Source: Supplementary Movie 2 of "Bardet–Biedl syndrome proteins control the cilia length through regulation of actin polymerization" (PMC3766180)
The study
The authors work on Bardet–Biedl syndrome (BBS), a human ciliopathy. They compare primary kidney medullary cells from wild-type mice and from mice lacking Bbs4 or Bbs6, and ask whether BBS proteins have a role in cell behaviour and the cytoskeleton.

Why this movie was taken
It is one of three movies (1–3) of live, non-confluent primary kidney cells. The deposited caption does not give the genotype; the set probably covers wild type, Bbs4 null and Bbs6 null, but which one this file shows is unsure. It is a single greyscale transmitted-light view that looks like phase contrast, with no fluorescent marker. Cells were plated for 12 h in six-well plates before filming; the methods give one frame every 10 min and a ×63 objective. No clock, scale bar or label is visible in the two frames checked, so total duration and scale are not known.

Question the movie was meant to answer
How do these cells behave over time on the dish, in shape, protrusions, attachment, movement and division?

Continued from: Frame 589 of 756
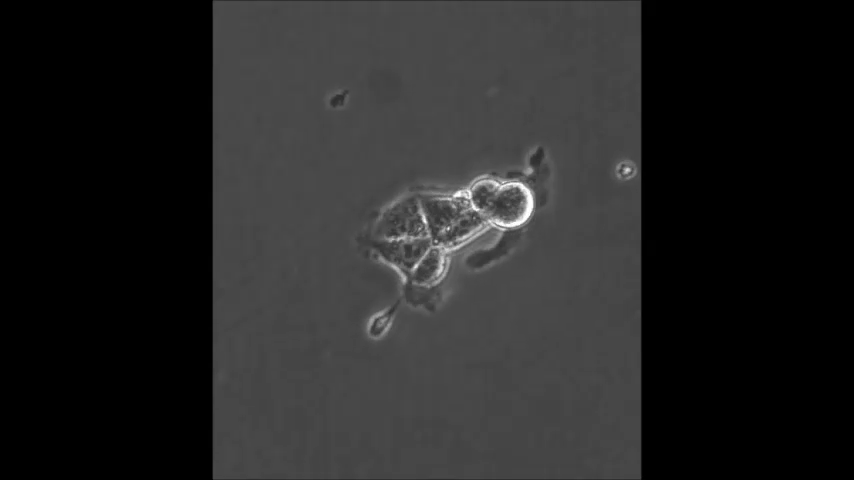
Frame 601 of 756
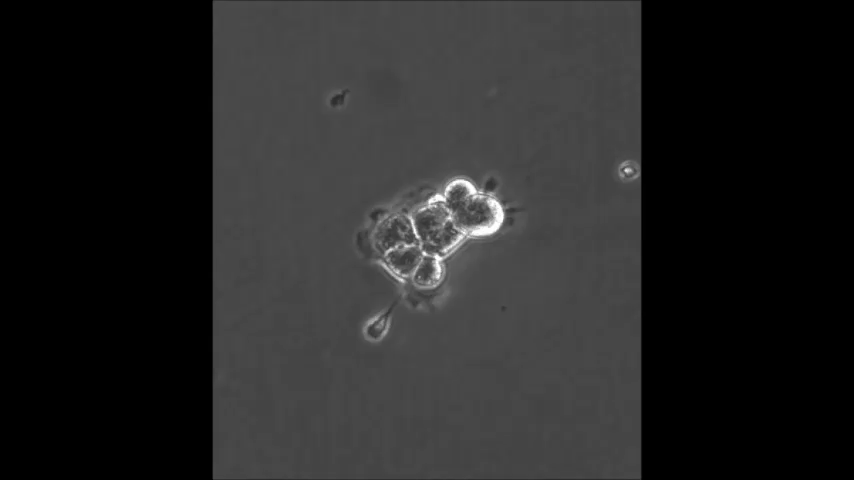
The contraction now spreads from the pair at the upper-cell end through the whole island within about 20 min, so the sheet near the stalk was another transient spreading phase. The pair starts shifting inward first. Later, the flat cells shorten and thicken into plump, separately outlined bodies, and the small body rounds again. Myosin II tension probably passes from cell to cell through their junctions, although a shared trigger would look similar. The multicellular corner holds, and the boundaries curve and notch without opening, so cohesion again outlasts spreading.

The dark strips beside the pair nearly vanish in the last step, so most were probably thin lamella that held on and then let go, rather than residue. The foot also breaks into patches. Near the stalk, a taut bright edge stays in place as the cell body draws back behind it, suggesting surviving anchors at its ends. The stalk thins, but its swollen tip holds. Both domes persist with no new cleft, which gives no support for division.

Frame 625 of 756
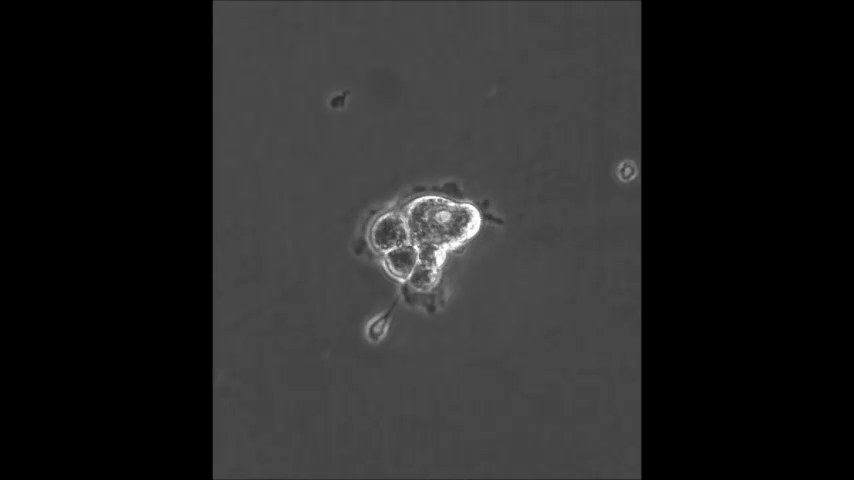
The island keeps compacting, now mainly by drawing the pair of domes at the upper-cell end into the cell beside it. Early on, the two domes slide inward and their separate outlines merge beneath one smooth, bright contour. High cortical tension and adhesion probably minimise exposed surface, as in a rounding aggregate; the lost internal boundaries more likely reflect overlap than cell fusion. As the pair retreats, a forked process stays on the dish, then shortens to one spike, probably a retraction fibre losing its anchors.

The central cell's end nearest the stalk side pinches into a distinct lobe, perhaps a hidden neighbour emerging; I see no mitotic sequence. The two cells near the stalk round further but keep their contact, while ragged patches persist around the island's base.

The bright remnant of the drifted-in cell slides from the island's edge over the merged domes and ends as a pale, round spot above them. It is therefore probably an overlying or engulfed dying cell, rather than a vacuole or a nucleus of the domed cells. The stalk still holds.

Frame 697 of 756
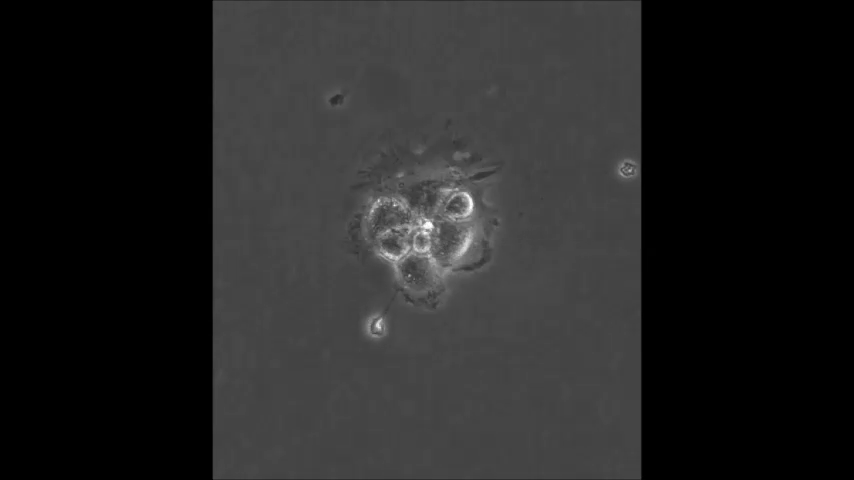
The island moves from compaction into another round of spreading. First, the merged contour resolves into a large dome and a two-lobed body, whose cleft soon deepens into two round cells. That restores the three bodies that had merged, which supports overlap rather than fusion. The lobe pinched from the central cell also becomes a small, separately outlined inner body, so seven bodies can now be counted. A division within the two-lobed body is possible but not needed to explain the count. Cortical tension probably stays high at this stage: most cells remain domed, and the taut edge near the stalk draws in, yet every cell keeps contact with the cluster.

Ragged lamellae then widen slowly around the base before the large dome flattens abruptly late on, losing its bright rim as a broad sheet with dark, roughly radial strips extends beyond it. Renewed actin protrusion on fresh adhesions, with falling cortical tension, probably drives this. The larger former lobe flattens too, as does the cell nearest the stalk, which sits over its own ragged foot, while the smaller lobe stays round, so the cells relax unevenly.

The pale remnant of the drifted-in cell stays visible and settles as a bright, compact body at the central junction. The stalk thins but holds.

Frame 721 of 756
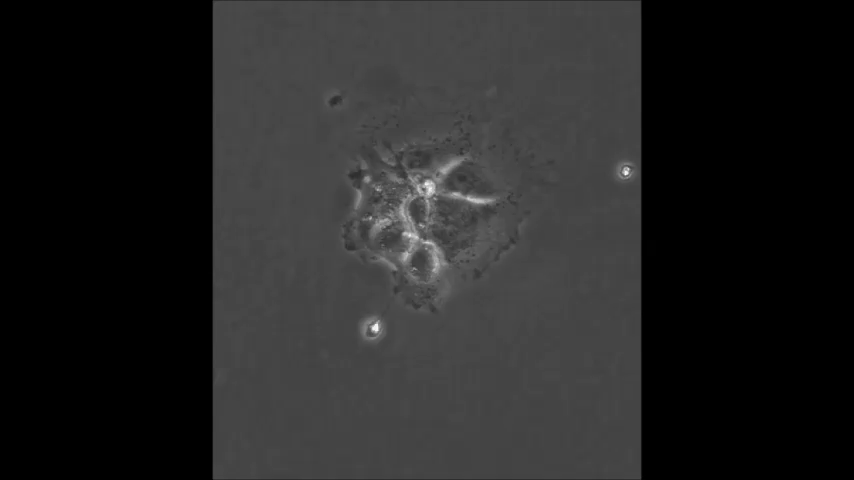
The island enters its broadest coordinated spreading phase, and the remaining domes relax in sequence. The smaller lobe goes first, quickly losing its bright rim and becoming a flat wedge between two spread neighbours. All three then advance outward, showing nucleus-like outlines or dispersed granules. The long, straight boundaries between them converge on the central junction, suggesting that contacts lengthen under tension while actin-driven protrusion pulls the free edges outward. Beside the wedge, the larger lobe's thick, dark margin moves out and breaks into fine patches, consistent with a ruffling edge thinning as it advances.

The two cells on the opposite flank flatten more slowly, mostly late, leaving anchored points and short taut arches. The small inner body that pinched off the central cell stretches into a teardrop, then an oval, probably squeezed or pulled by its neighbours, so it is deformable rather than simply stiff. The cell above the foot goes the other way, contracting its body late while its foot stays attached. The bright body at the junction persists, and the stalk is now barely visible. I see no division.

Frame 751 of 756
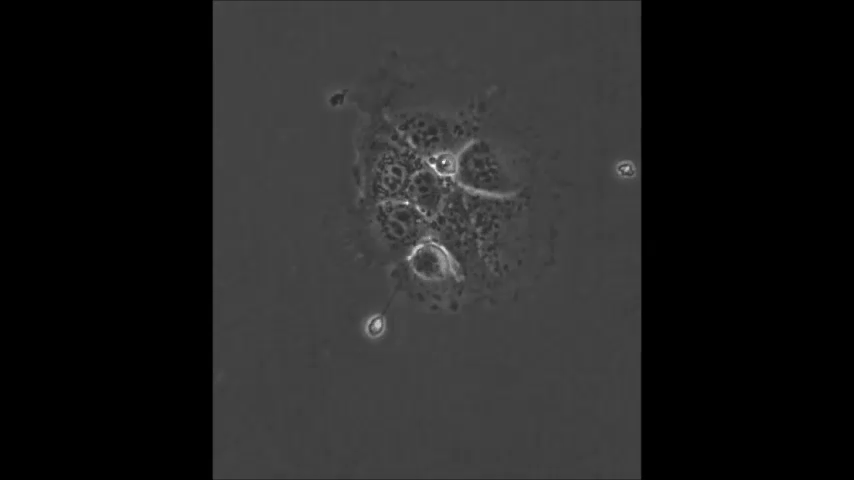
The island completes its spreading into a nearly continuous, thin sheet, with one holdout. The two slower cells on the stalk-side flank flatten steadily, and their taut outer arches give way to advancing lamella, suggesting that protrusion and new adhesion now outweigh myosin II tension. The small inner body loses its bright outline and later shows a nucleus-like disc with dark, nucleolus-like spots, so it is probably an intact cell that respread, not a fragment. Similar discs appear in several neighbours; flattening begins first, but a late focus change sharpens these details and the granules.

Seven cells can now be inferred, three more than the original four, besides the bright remnant at the junction. That fits three earlier divisions, although hidden cells are not excluded.

The wedge cell's long boundaries curve without opening as the central junction moves away from the stalk. The cell above the foot remains domed with a thick crescent-shaped rim while its foot thins, suggesting persistent cortical tension; mitotic rounding is possible, but no division appears. The stalk still holds.

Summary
Kidney epithelial cells balance actin-driven spreading and integrin adhesion against myosin II tension, while cell–cell junctions share the load. These mechanisms are known from other work; this movie shows only shape, contact and position. Each image is held for six movie frames, so there are 126 exposures; at the stated 10 min interval the film covers about 21 h.

Four thick cells began as a chain (frame 1). They spread unevenly and reversibly to frame 295, one cell leaving a long stalk with an anchored tip. From about 337 to 439 (roughly 3 h) the island contracted into domes on shrinking lamellae. It partly respread by 493, and a cell rounded and probably divided by 535. The stalk-side cells formed a sheet by 589, then the island compacted again within an hour, through 625. From about 697 to 751 domes relaxed in sequence into a thin sheet of about seven cells, one staying domed, covering roughly twice the starting area. Contacts bent, shortened and lengthened but mostly held, consistent with strong cohesion and changeable grip on the dish.

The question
The movie answers it partly. It clearly shows cells that alternate between spreading and rounding (295, 439, 589, 751), make lamellae that often fail to hold, keep some anchors for long periods, and stay together. The island shifts and rearranges but does not disperse or migrate far. Division probably happened three times: one cell becomes two near 313, near 451 and at 535, taking four cells to seven. The 535 event is the best supported; the first two lack a clear furrow, and a hidden cell could explain either. The movie cannot show whether BBS proteins matter, because genotype is unknown, and neither cilia, actin nor adhesions are labelled.

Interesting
The island seems to contract and relax collectively (367–439, 589–625, 697–751). Tension may pass through junctions, or cells may share a trigger such as medium or temperature change. I am confident of the shape cycles, but not of the cause. Traction force microscopy with a myosin reporter, laser cutting of one junction and distant islands as controls would test this.

One stalk tip stays anchored from about frame 295 to the end, some 12 h, moving by less than a cell's width while its shaft thins and thickens. It may be a retraction remnant whose adhesions turn over slowly. I am fairly sure it persists, but unsure which cell owns it late on. Paxillin and membrane reporters, with photobleaching of the tip, would test this.

The probable divisions occur within a contacting cluster, and blebs accompany them (313, 451, 535). Rounding from contractility alone looks similar here, so some apparent rounding may be mitotic and some not. My confidence is moderate. Histone and anillin reporters would separate them and allow division success to be compared between genotypes.

